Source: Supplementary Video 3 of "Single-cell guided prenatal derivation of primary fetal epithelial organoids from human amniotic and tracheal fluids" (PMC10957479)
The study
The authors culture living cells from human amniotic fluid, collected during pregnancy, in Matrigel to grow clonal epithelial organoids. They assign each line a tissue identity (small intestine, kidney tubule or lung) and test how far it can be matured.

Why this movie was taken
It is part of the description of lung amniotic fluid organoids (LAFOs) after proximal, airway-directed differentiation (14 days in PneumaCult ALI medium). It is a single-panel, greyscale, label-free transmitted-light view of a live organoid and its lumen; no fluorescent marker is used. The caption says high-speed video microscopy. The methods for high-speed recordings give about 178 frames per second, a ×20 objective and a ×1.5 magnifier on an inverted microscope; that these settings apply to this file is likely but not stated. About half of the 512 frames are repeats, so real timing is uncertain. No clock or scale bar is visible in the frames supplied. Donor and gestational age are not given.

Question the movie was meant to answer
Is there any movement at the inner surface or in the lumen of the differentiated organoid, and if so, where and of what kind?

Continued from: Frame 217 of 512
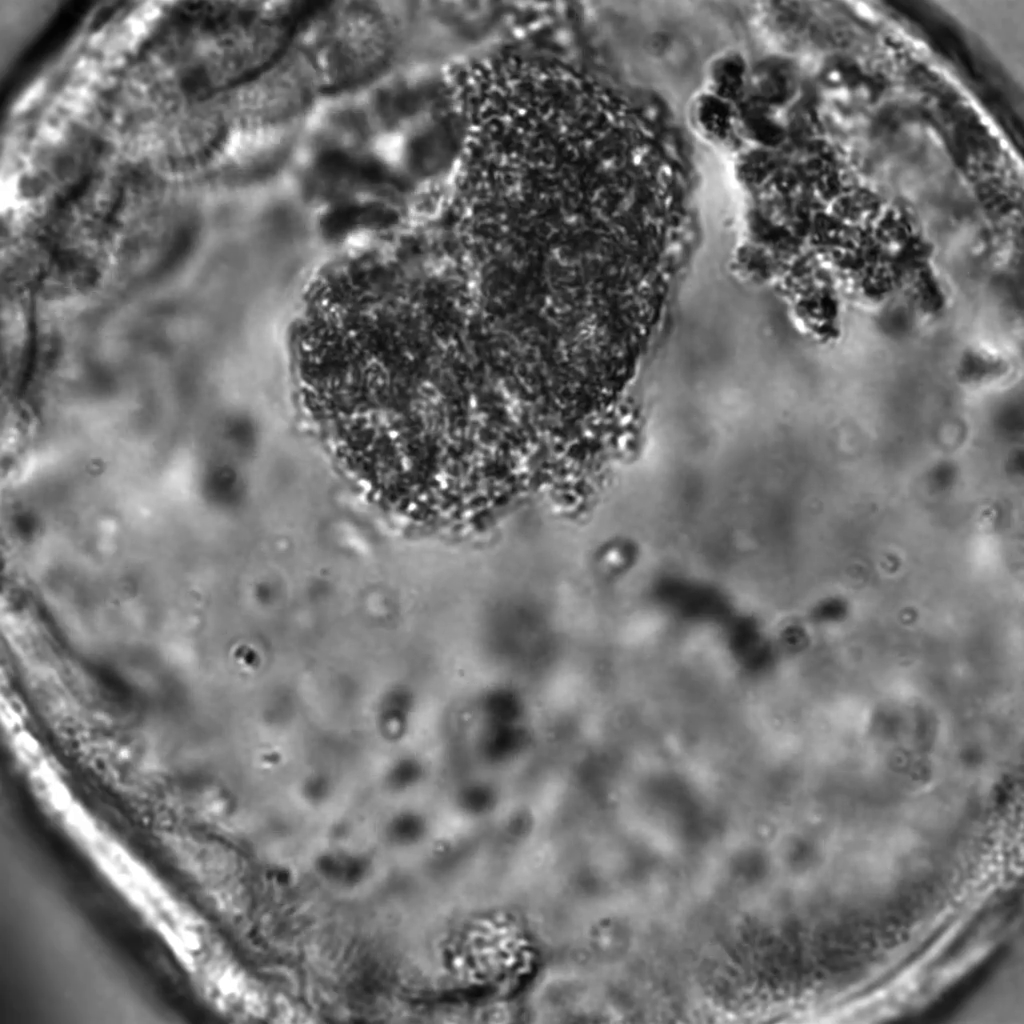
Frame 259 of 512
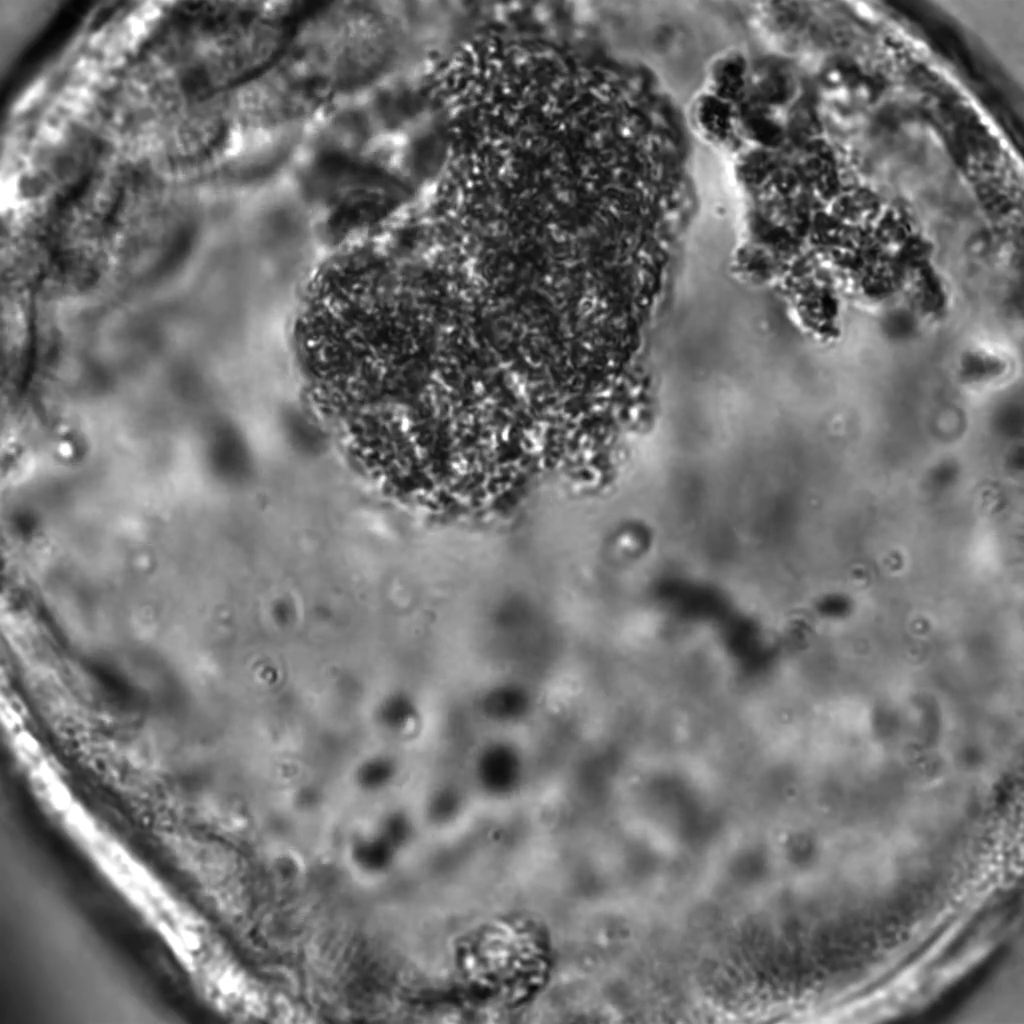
The luminal flow keeps turning the large mass anticlockwise, by about another 5°, but bodies at different depths now clearly travel in opposing directions. Sharp particles between the mass and the fringed flank move down and inward, while several blurred bodies below them shift back toward that flank. A return current is expected in a closed sac, since fluid pushed one way must come back elsewhere.

A single return layer does not explain everything. The upright pair below the mass opens early, its lower member dropping and then nearly stopping, and the blurred bodies beside the flank separate steadily, one heading for the mass. The region around those flank bodies also pulses about every four frames, matching the fringed bulge, so its cilia shake material some way into the lumen; the slow separation is better explained by shear or depth.

The small cluster is drawn down the cleft beside the fringed bulge and comes apart into separate bright bodies, or appears to as it tilts. The granular body on the opposite wall creeps forward and shows a rounder profile, so it was slowed rather than firmly caught, as I had suggested. The second clump stays anchored, as do the bases of the beating hairs.

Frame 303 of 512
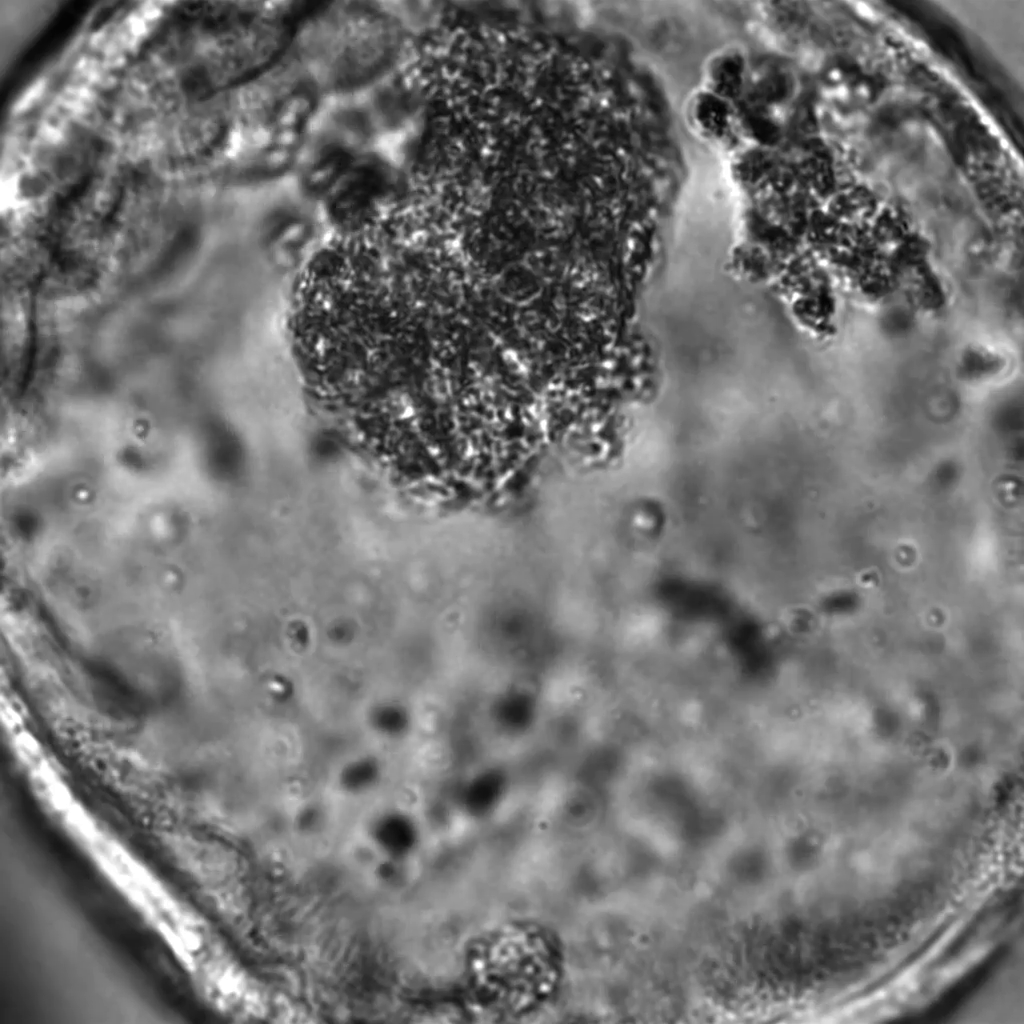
The luminal flow goes on turning the large mass anticlockwise, by roughly another 5°, and rolling it in depth. A ring-shaped, vesicle-like profile sharpens inside the mass, and blurred bodies at its notch resolve into lobed, cell-sized clusters. I suggested those bodies were attached to the wall or in slower fluid. Their rolling into focus beside the mass makes loose, partly independent material more likely, though contact with it is uncertain.

Bright bodies leave the cleft and pass along the inner face of the fringed bulge, where they jump forward and back between successive frames while hairs beside them swing about every four frames. Wall cilia are thus moving luminal material right at the surface.

Sharp particles near the fringed flank still move down and inward, while bodies on the far side of the mass drift outward and slightly up, so the loop persists. Below the mass, the pair separates further, mostly late on: its lower member shifts toward the fringed flank and elongates, while the elongated body beside it rounds up with a small satellite below. Rocking in this region now follows the faster, 3.7-frame pace of the opposite wall's patch. The granular body creeps onward, and the second clump remains essentially anchored.

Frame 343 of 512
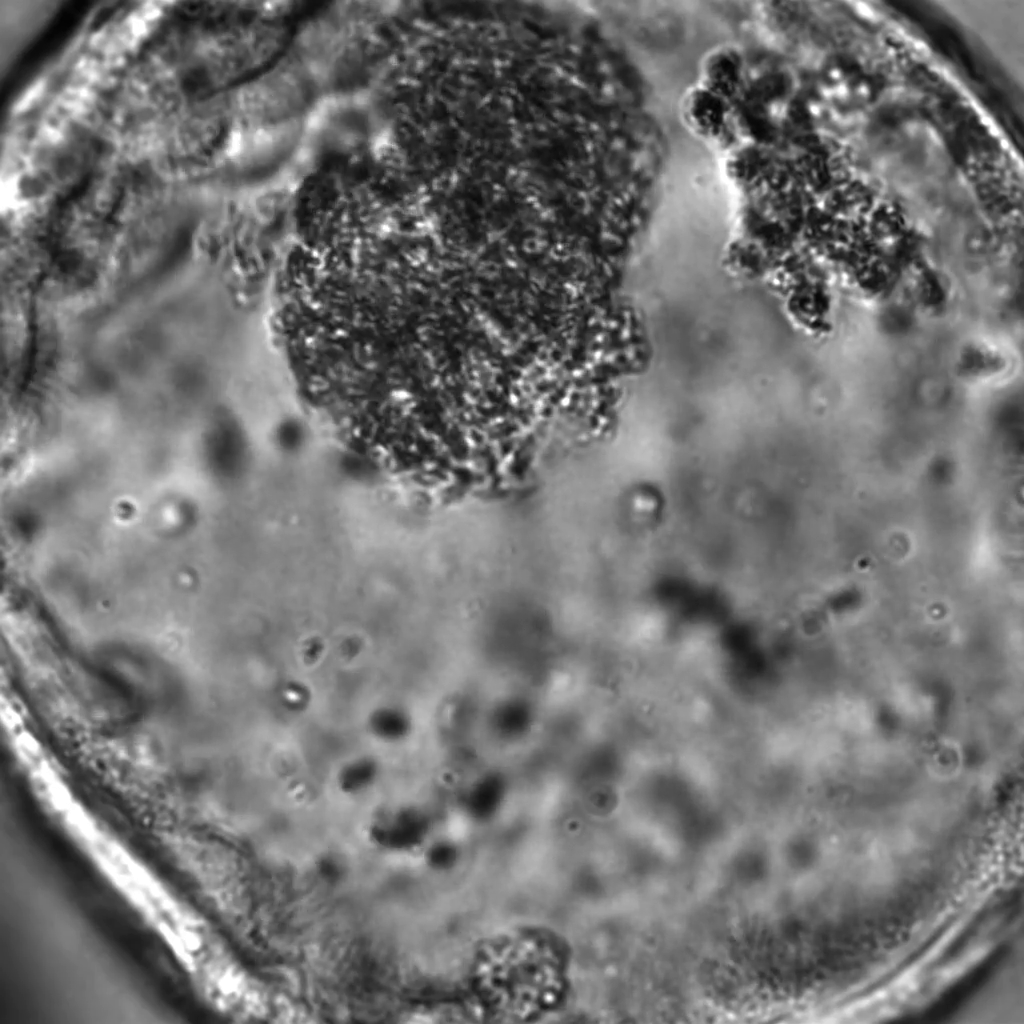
The luminal fluid keeps circulating, and its layers now clearly move at very different speeds. A small blurred body on the fringed-flank side approaches a larger blurred one that hardly moves, merges with its outline midway, then emerges on the side facing the mass. It travels about three to four times as far as the sharp particles nearby, which again move down and inward. Below the mass, a satellite similarly shifts past its blurred neighbour, while four other dark bodies make little headway. Bodies passing at different depths therefore explain much of the slow closing and separating; the fast rocking is separate, about every 3.7 frames here, and matches the beat of the nearby hairy wall patch.

Beside the fringed bulge, the bright cluster is drawn out and swept off the wall, ending as stringy material spread between bulge and mass around a body already there. Strong shear next to beating cilia probably pulls it apart, though tilting could contribute and mucus may bind it.

The large mass turns about another 4° anticlockwise and rolls: its notch fills in and the ring-shaped profile fades. The hairs keep swinging on the bulge and the opposite wall, their bases fixed.

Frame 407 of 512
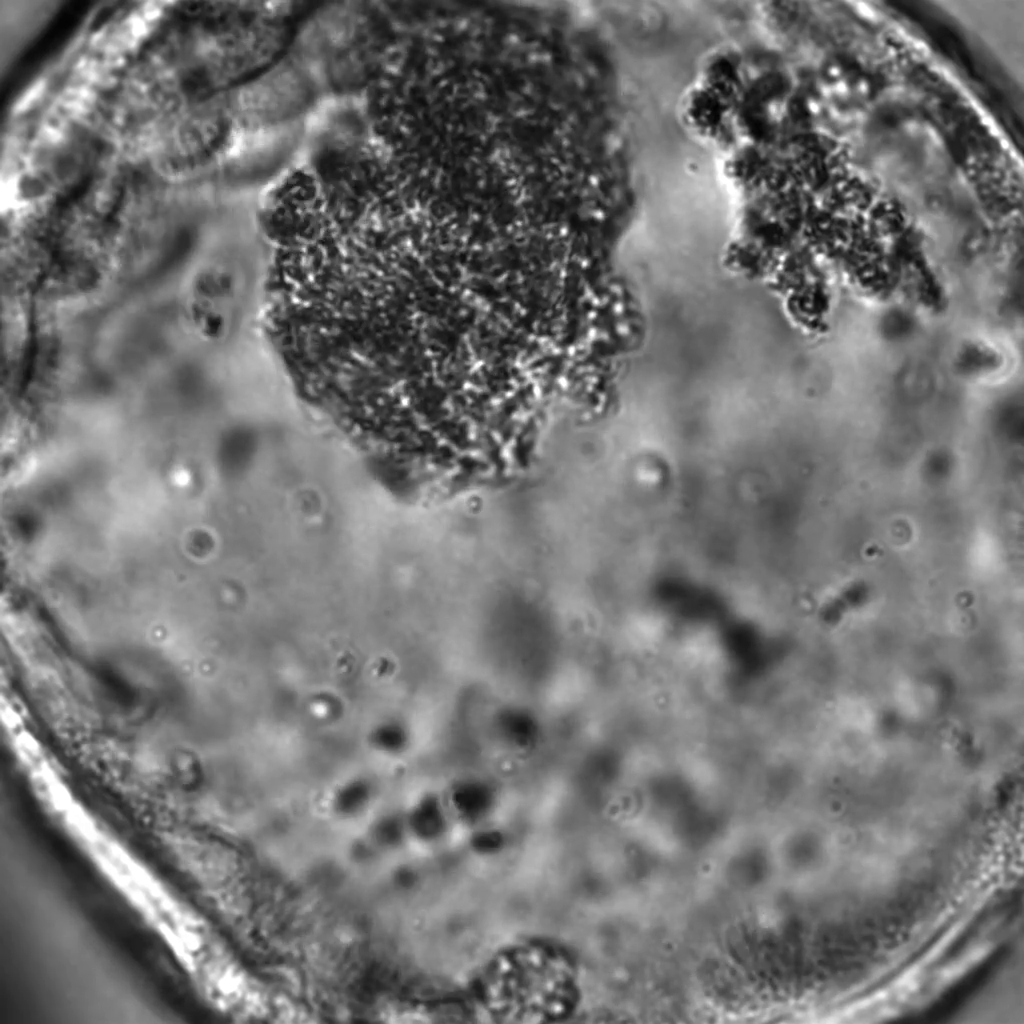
The luminal fluid still circulates in layers, turning the large mass anticlockwise by about another 5° as its upper end swings toward the fringed flank. The mass also keeps rolling: at its notch, a blurred dark lobe sharpens into a rounded, cell-sized cluster at the margin.

A dark body arrives quickly from the fringed flank, crosses the loose lobed material and vanishes at the mass's edge, probably passing above or below it. The loose material itself drifts slightly down and resolves into two compact bodies, so its stringiness was partly defocus and the case for mucus weakens. Two neighbouring particles near this flank also pass each other, one moving down and inward and the other up, while bodies beyond the mass drift upward.

The dark bodies below the mass creep downward as they rock, so slow fluid fits better than firm attachment. Ciliary pumping continues without tiring: the fringed bulge beats every four frames, the patch behind the granular body every 3.7 and the broad patch ahead of it about every five. These patches seem to keep separate clocks, although all push into one lumen.

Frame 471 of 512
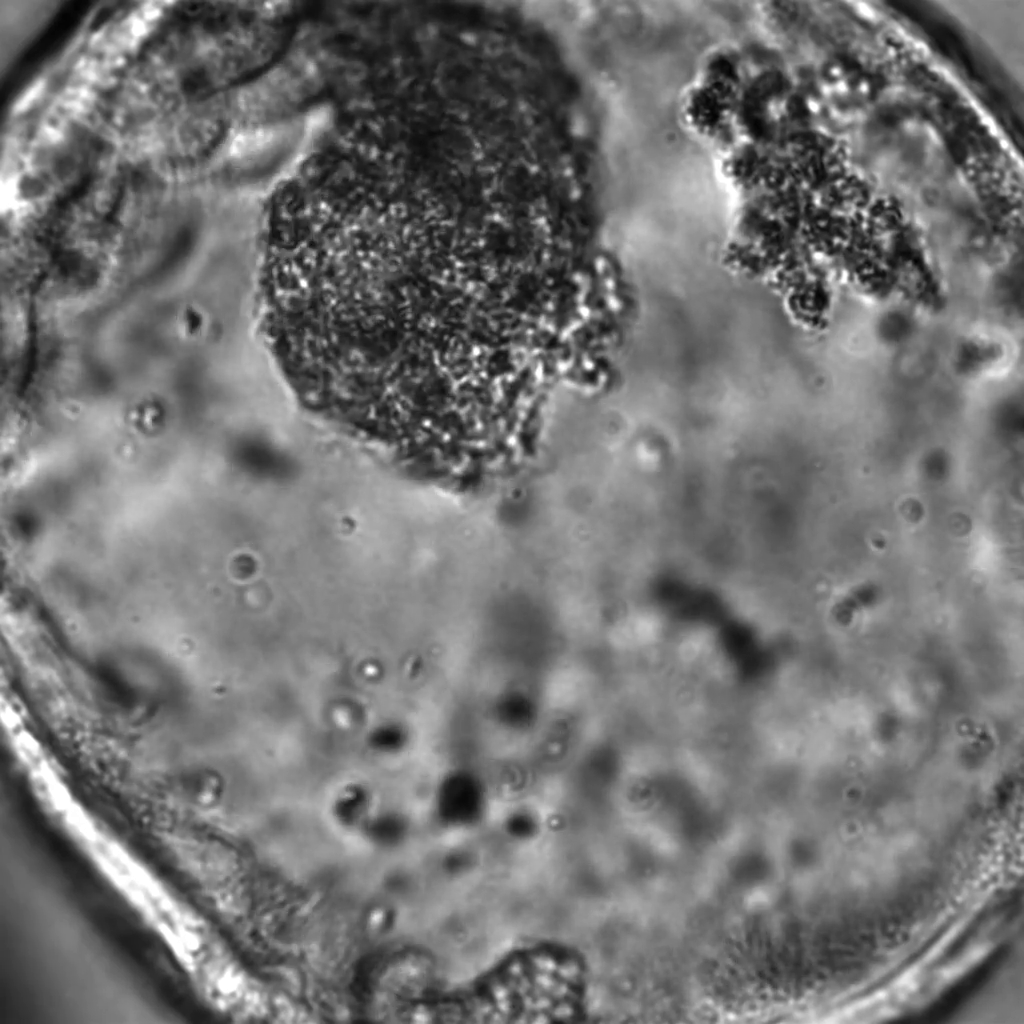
The luminal fluid keeps being pumped around in the same sense. The large mass turns about another 6° anticlockwise and shifts toward the fringed flank, while its surface rolls. The rounded, cell-sized cluster at its notch flattens into the margin, and the vesicle-studded lobes sharpen. Because that cluster stays with the turning mass, it is probably adhered to it rather than independent, as I had proposed.

The two compact bodies beside the flank swing from upright to side by side, then slide toward the mass and disappear at its edge by mid-interval, again probably at another depth. A bright particle close by moves up and outward, resolving into a lobed cluster, so counterflow persists there. Below the mass, two dark bodies close into one outline, either overlapping in depth or adhering, while their surroundings rock about every 3.6 frames.

On the opposite wall the granular body broadens as a rounded body emerges beside it. The hairs keep beating at unchanged rates, every four frames on the fringed bulge and 3.7 on the opposite patch, so the pump is steady and the changing paths of the debris come from depth, shear and position.

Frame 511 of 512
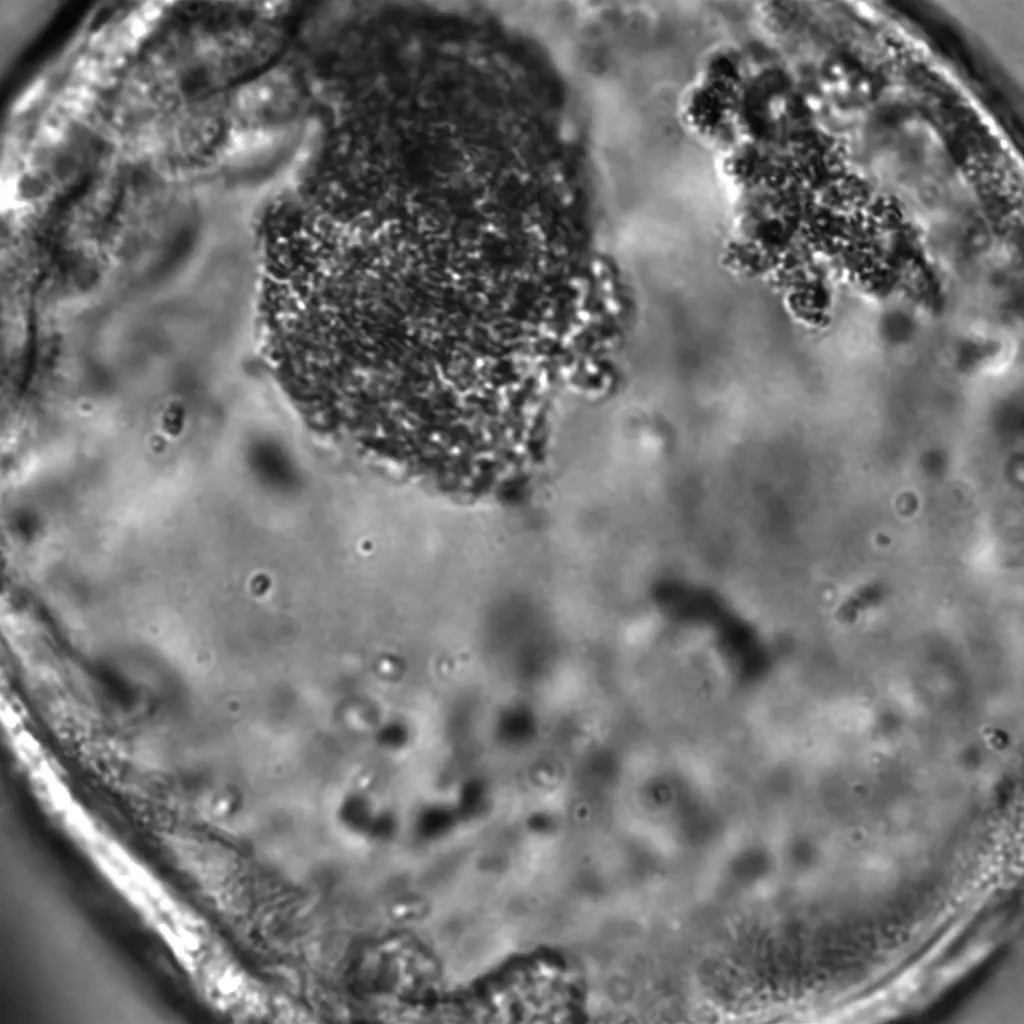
The lumen is still being stirred as the recording ends. The large mass turns about another 3–4° anticlockwise, its lower tip moving away from the fringed flank and its upper end toward it. Beside that flank, a free body loses focus and travels inward, mostly in the second half, until it abuts the mass's margin; contact or overlap in depth is unclear. The lobed cluster I placed in a counterflow first stalls, then drifts inward while tumbling, so it probably crossed between fluid layers.

Below the mass, the two dark bodies that had closed together open again but remain touching. They had not merged, and a loosely joined pair tumbling in shear fits best.

The cilia are still beating. On the fringed bulge the hairs return to almost the same posture every fourth frame, and the opposite wall's patches swing at about 3.7 and 4.8 frames. Motion at the inner surface and transport in the lumen are therefore both present to the end, as expected of working multiciliated cells. True beat frequency, and the direction of the effective stroke, would still need known frame times and a closer view.

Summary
The organoid is a closed sac of airway-directed fetal lung epithelium whose inner wall carries beating cilia and whose luminal fluid circulates throughout. Hairs on the fringed bulge swing about every four frames, a patch on the opposite wall every 3.7, and a broader patch beyond it every 4.4–5.0, all from start to end. Where viscosity leaves no inertia to coast on, such strokes are the likeliest pump. By frame 511 the large granular mass, probably shed cells, has turned anticlockwise by roughly 60° while rolling in depth. Free bodies join the loop and also rock at the pace of nearby cilia. A small cluster rounds a bulge, slips down a cleft and appears to be swept off the fringed bulge (frames 141–343). Bodies moving against or past neighbours, clearest at frames 259–407, show layered flow, as a sealed sac requires. Real times are uncertain. Successive frames all differ, so repeats are not evident in this file; at 178 frames per second the cilia would beat 35–50 times per second, whereas healthy airway cilia average about 10–11 (PMC7545929, PMC8469815). The frames are probably spaced about four times wider, giving a movie of some 10–13 seconds, though undersampling of a faster beat cannot be excluded.

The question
Yes, in both places. At the inner surface, rooted hairs bend and recover rhythmically on the fringed bulge (frames 1–8, 60–67 and 500–507) and on the opposite wall (frames 300–307). In the lumen, sustained, directional transport brings rotation, tumbling and shear, visible by comparing frames 1, 73, 217, 343 and 511. The fixed outer wall, and rates that differ between patches, rule out stage vibration; the shared drift rules out Brownian motion. That cilia drive the flow is a strong inference: no dynein block or ciliary stain is shown.

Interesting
Ciliated patches keep different rates, differing by about a third. They may differ in maturity, mucus load or ciliary length. Confidence is high for the difference and low for its cause; beat mapping over days of differentiation, with acetylated tubulin staining, would test it.

Beating and transport do not match everywhere. Blurred bodies near the broad, slower patch hardly move from frame 1 to 511 although its hairs swing. Its cilia may be sparse or poorly aligned, or the bodies may be stuck at another depth. Confidence is low; tracer beads and a basal-body polarity marker would help.

The flow makes a coherent loop, so patches may share a direction rather than beat at random. Confidence is moderate for the loop and low for tissue polarity. Three-dimensional particle tracking, with and without a dynein inhibitor, could test it.

The second clump and an elongated blurred body rock with the beat yet shift only slightly. Mucus or cell adhesion could tether them. Confidence is moderate for tethering and low for its cause; focal stacks, mucin (MUC5AC, MUC5B) and viability staining, and a mucolytic would help.

